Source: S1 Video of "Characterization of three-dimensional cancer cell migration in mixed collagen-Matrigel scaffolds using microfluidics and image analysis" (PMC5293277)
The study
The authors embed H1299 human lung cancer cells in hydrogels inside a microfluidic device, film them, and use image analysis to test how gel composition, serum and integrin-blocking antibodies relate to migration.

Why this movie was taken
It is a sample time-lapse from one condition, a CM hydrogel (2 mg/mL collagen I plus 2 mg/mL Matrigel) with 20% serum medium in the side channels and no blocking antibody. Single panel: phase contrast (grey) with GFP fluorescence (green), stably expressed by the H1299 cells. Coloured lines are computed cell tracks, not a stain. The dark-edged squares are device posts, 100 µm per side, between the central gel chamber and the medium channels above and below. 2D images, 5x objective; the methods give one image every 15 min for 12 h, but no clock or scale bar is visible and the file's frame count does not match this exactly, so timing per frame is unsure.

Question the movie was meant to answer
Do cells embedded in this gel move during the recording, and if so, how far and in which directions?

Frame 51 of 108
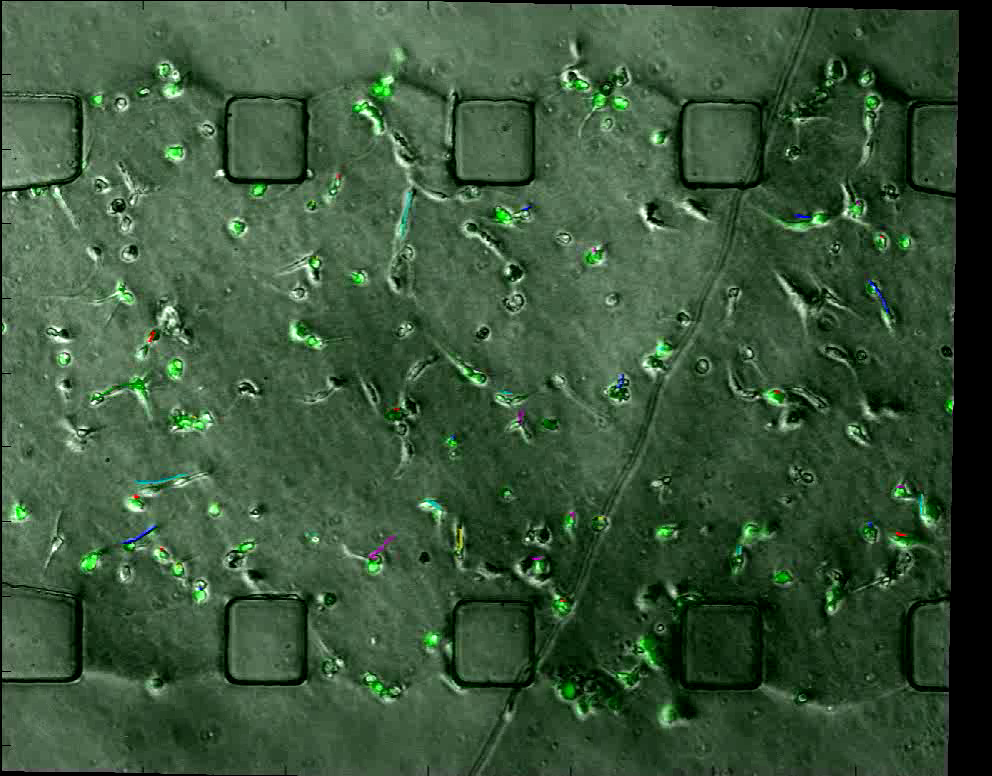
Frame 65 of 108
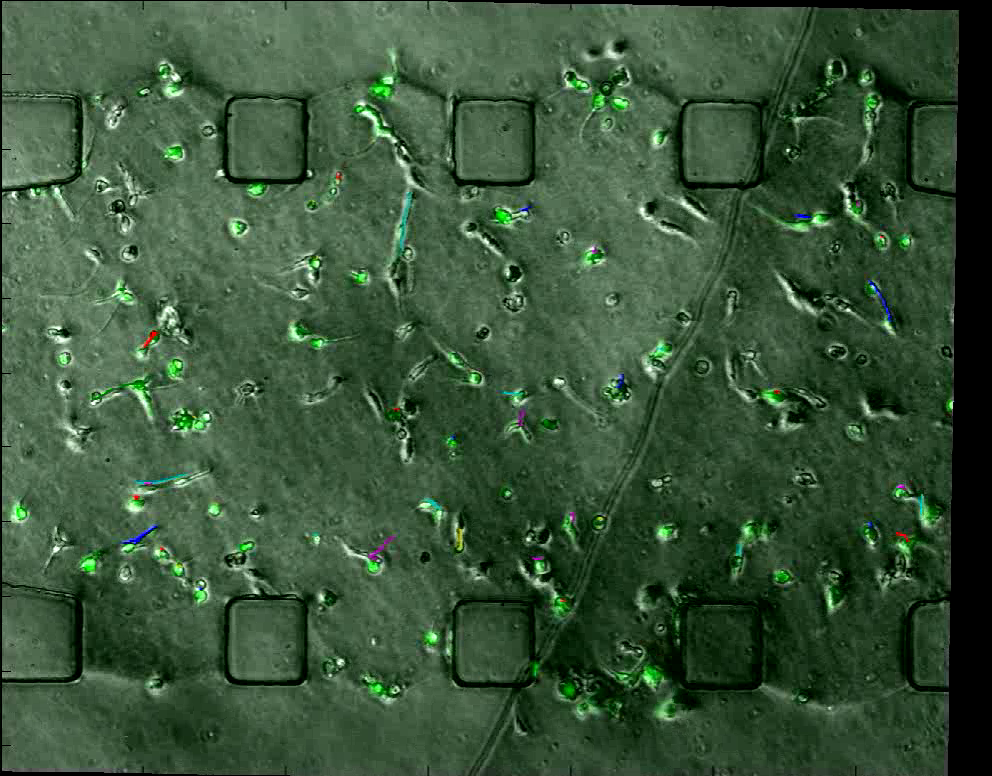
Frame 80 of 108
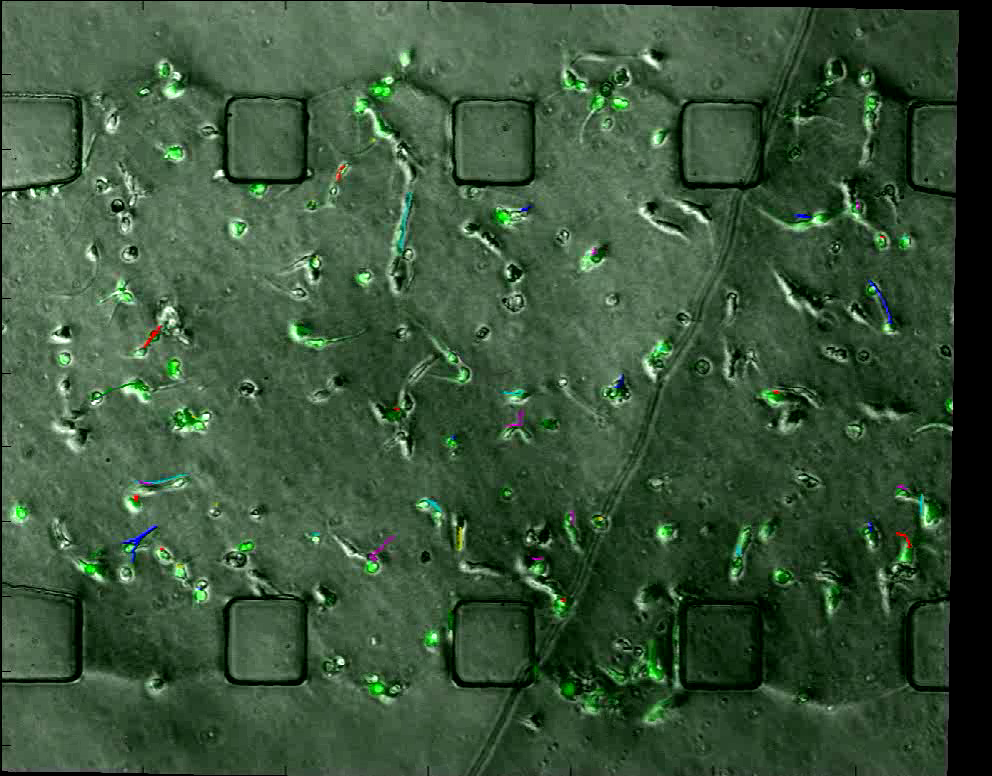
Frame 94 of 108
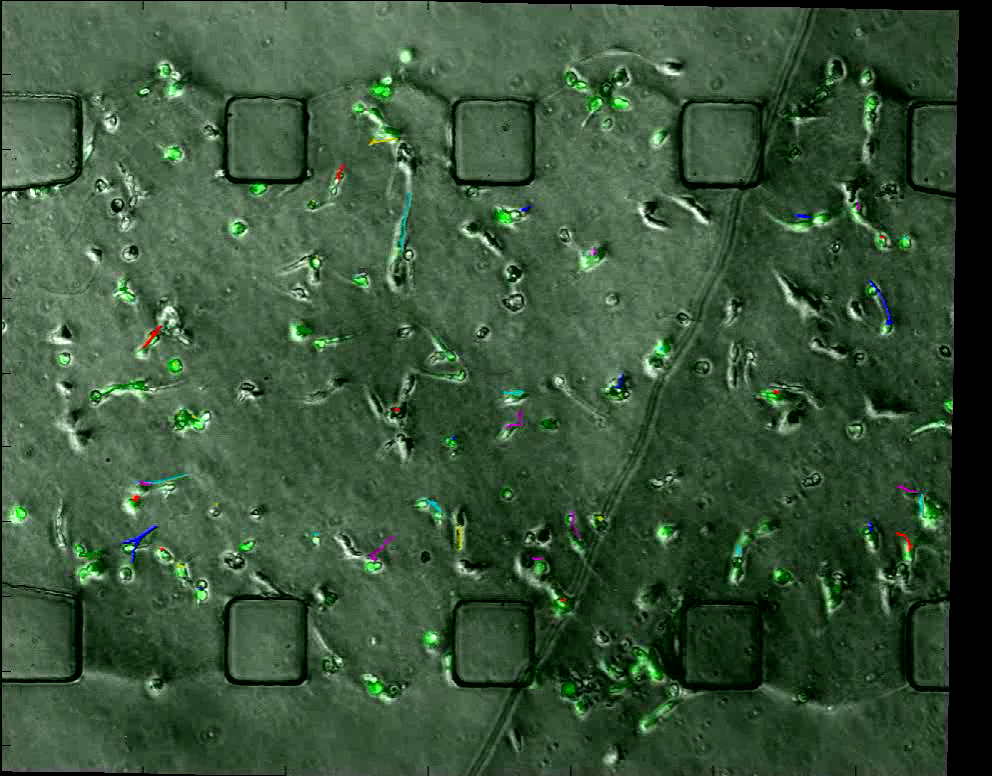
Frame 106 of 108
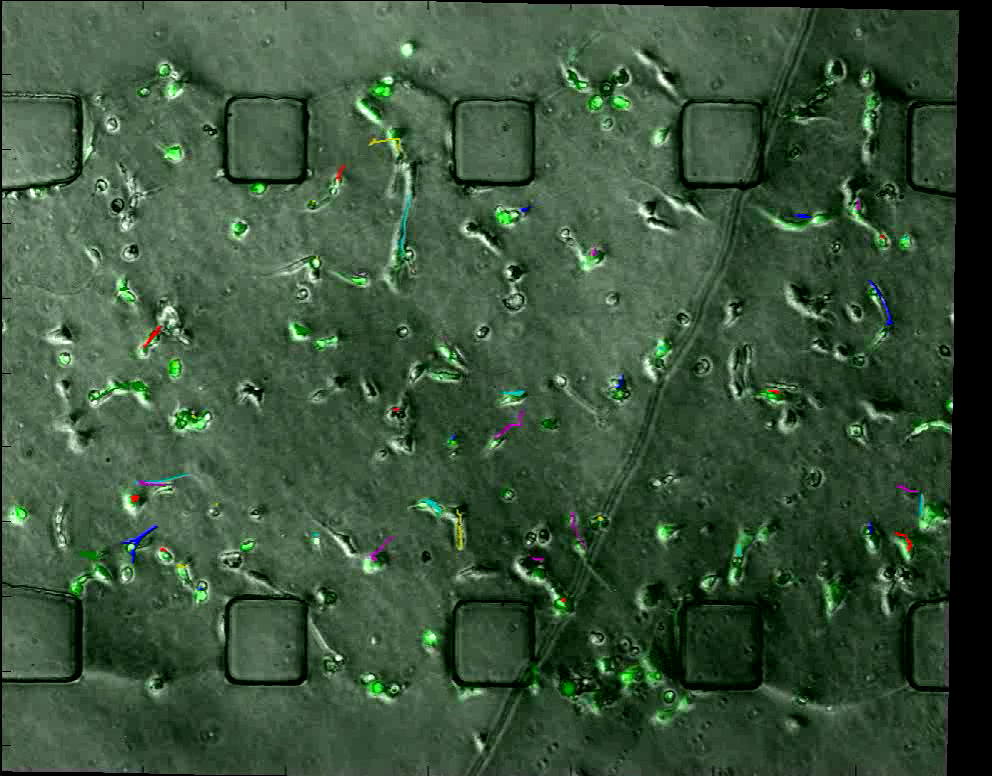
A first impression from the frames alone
A cell holds two competing arms, loses one, then moves along the arm it kept. Seen: this cell shows an inverted-V shape with two arms from about frame 43-55 to about frame 85. One arm is gone by frame 88-91. By frame 106 the body and track shift obliquely by about 15-20 µm along the line of the surviving arm. The notes recorded the arm loss and the late move separately and did not link them. Inference: two adhesive fronts may balance each other and stall the body, and release of one may let contractility move the cell. If general, long pauses in 3D would partly reflect unresolved tug-of-war between fronts, which would help explain why long processes predict travel poorly.

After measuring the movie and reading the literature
Cell drops old arm, follows its newer one
One lung cancer cell in a gel grew one arm, then a second holding most of its body, advanced along the second for hours, pulled in the first arm within about 15 minutes, and jumped further along the second 1.5 to 1.75 hours later.

The test that would settle this, the order of arm loss and movement in many cells, could not be run: the movie gave one measurable cell and five others scored only by eye. The test that could be run in this cell, a speed-up after arm loss, came out not significant.

A cell moving through a gel may put out more than one arm. The first reader proposed that this cell was held still by two competing arms and moved when one let go. The two arms, the loss and the late move are real in this one cell, but their order and balance differ from that account.

The movie repeats images: 48 distinct pictures fit the paper's 15-minute interval over 12 hours. The cell first made a thin process to the lower right. A left arm appeared at about 4.25 h and from then held most of the GFP. So there was an older, thinner arm and a newer one carrying the body.

The left lobe hardly moved until about 6 h, which would fit a stall. It then advanced at 3.4 µm/h from 5.75 to 9.5 h while both arms were present, measured with the right arm masked out. The old arm's tip stayed put for over five hours, its neck thinned at f84-87, and it was gone one interval later, at 9.75 h. Area and GFP on the left rose at that moment, favouring retraction over a separate cell leaving, though at 5x this is inference.

For the next 1.5 h the lobe moved at 3.0 µm/h, no faster than before. One step of about 15 µm then made up most of the roughly 17 µm that the track moved after loss. A prompt release of stored tension is therefore not shown; a delayed effect is not excluded. Posts did not drift and reference spots moved at 1 µm/h or less before loss.

Of the five other cases, two fit loss-then-move, one of them weakly; one moved while retracting; two did not travel clearly. The anti-beta3 movie has almost only round cells.

The best reading is front switching followed by retraction of the old, now trailing, arm, about 65% likely. Forces, adhesions and cause are untested.

The source paper reports distances, polarity and fixed-cell shapes, not this. The idea itself is in print: a model of 3D migration states that competing protrusions stabilise each other until one adhesion disassembles, and winning and losing arms have been filmed in other cells. One ambiguous example is all that is added, so the score is low.

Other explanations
(a) Tug-of-war: two arms stall the body and loss of one frees it. For: near-stillness from 4.25 to 6 h, fixed old tip for over 5 h, higher mean rate later. Against: advance before loss, unchanged rate for 1.5 h after loss, speed-up p = 0.11-0.29, or 0.33 without the one step. About 15%.
(b) Loss and later jump unrelated; movement is saltatory anyway. For: the same p values. About 15% as the sole account.
(c) The right arm is a separate cell or fragment, or left focus. For: blob-like at f84-87. Against: it grew from the body from f4, was continuous at f47-82, nothing remains at its site after f89, left side gained area and GFP, long depth of field. Not excluded at 5x; about 5%.
(d) Drift, splice or tracker error: drift excluded for the shape change. The track's left turn at f72 may be partly a segmentation shift, though lobe measures also move before it.

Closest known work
Nearest: PMC6980736 (opened), a model of 3D migration. Same: two or three protrusions stabilise each other by pulling in different directions, and only when one adhesion disassembles is the body pulled to the competing one; more simultaneous protrusions, less net movement. Differs: simulation. Left as new: one real H1299 example, which does not follow that order cleanly.
PMC12757058 (opened): winning and losing arms in macrophages and HUVECs on patterned networks.
PMC10150694 (opened): HL60 cells in forked channels, fronts coupled mechanically until one retracts.
PMC6863396 (opened): active rear retraction in 3D matrix, the process nearest my reading; no two-front choice in the passages read.
PMC5893312 (opened): branched protrusions in 3D collagen; protrusion activity, not length or lifetime, tracks speed.
PMC6964905 (opened): H1299 in the same gels; filopodia and traction; no arm-loss test seen.

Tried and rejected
Other arm losses in S1, by eye, unblinded, sampled frames, so no rate is claimed. (150,483): moves right from the start while its left arm is drawn in, concurrent. (505,400): left arm lost f56-60, track then shifts about 8-10 px right, weak support. (110,295): loses two thin arms by f97 with little travel, against. (130,390): lower arm shortens f72-87, body stays, arm regrows, against. (55,550), untracked: lower arm lost by f72, body then lies along the upper arm, for.
The first whole-cell GFP centroid could shift merely because the right arm thins; repeated with that arm masked out, the pre-loss advance held. An automatic tip measure was rejected: it jumped between 14 and 40 px from background. f108 is black in the crop and was excluded.

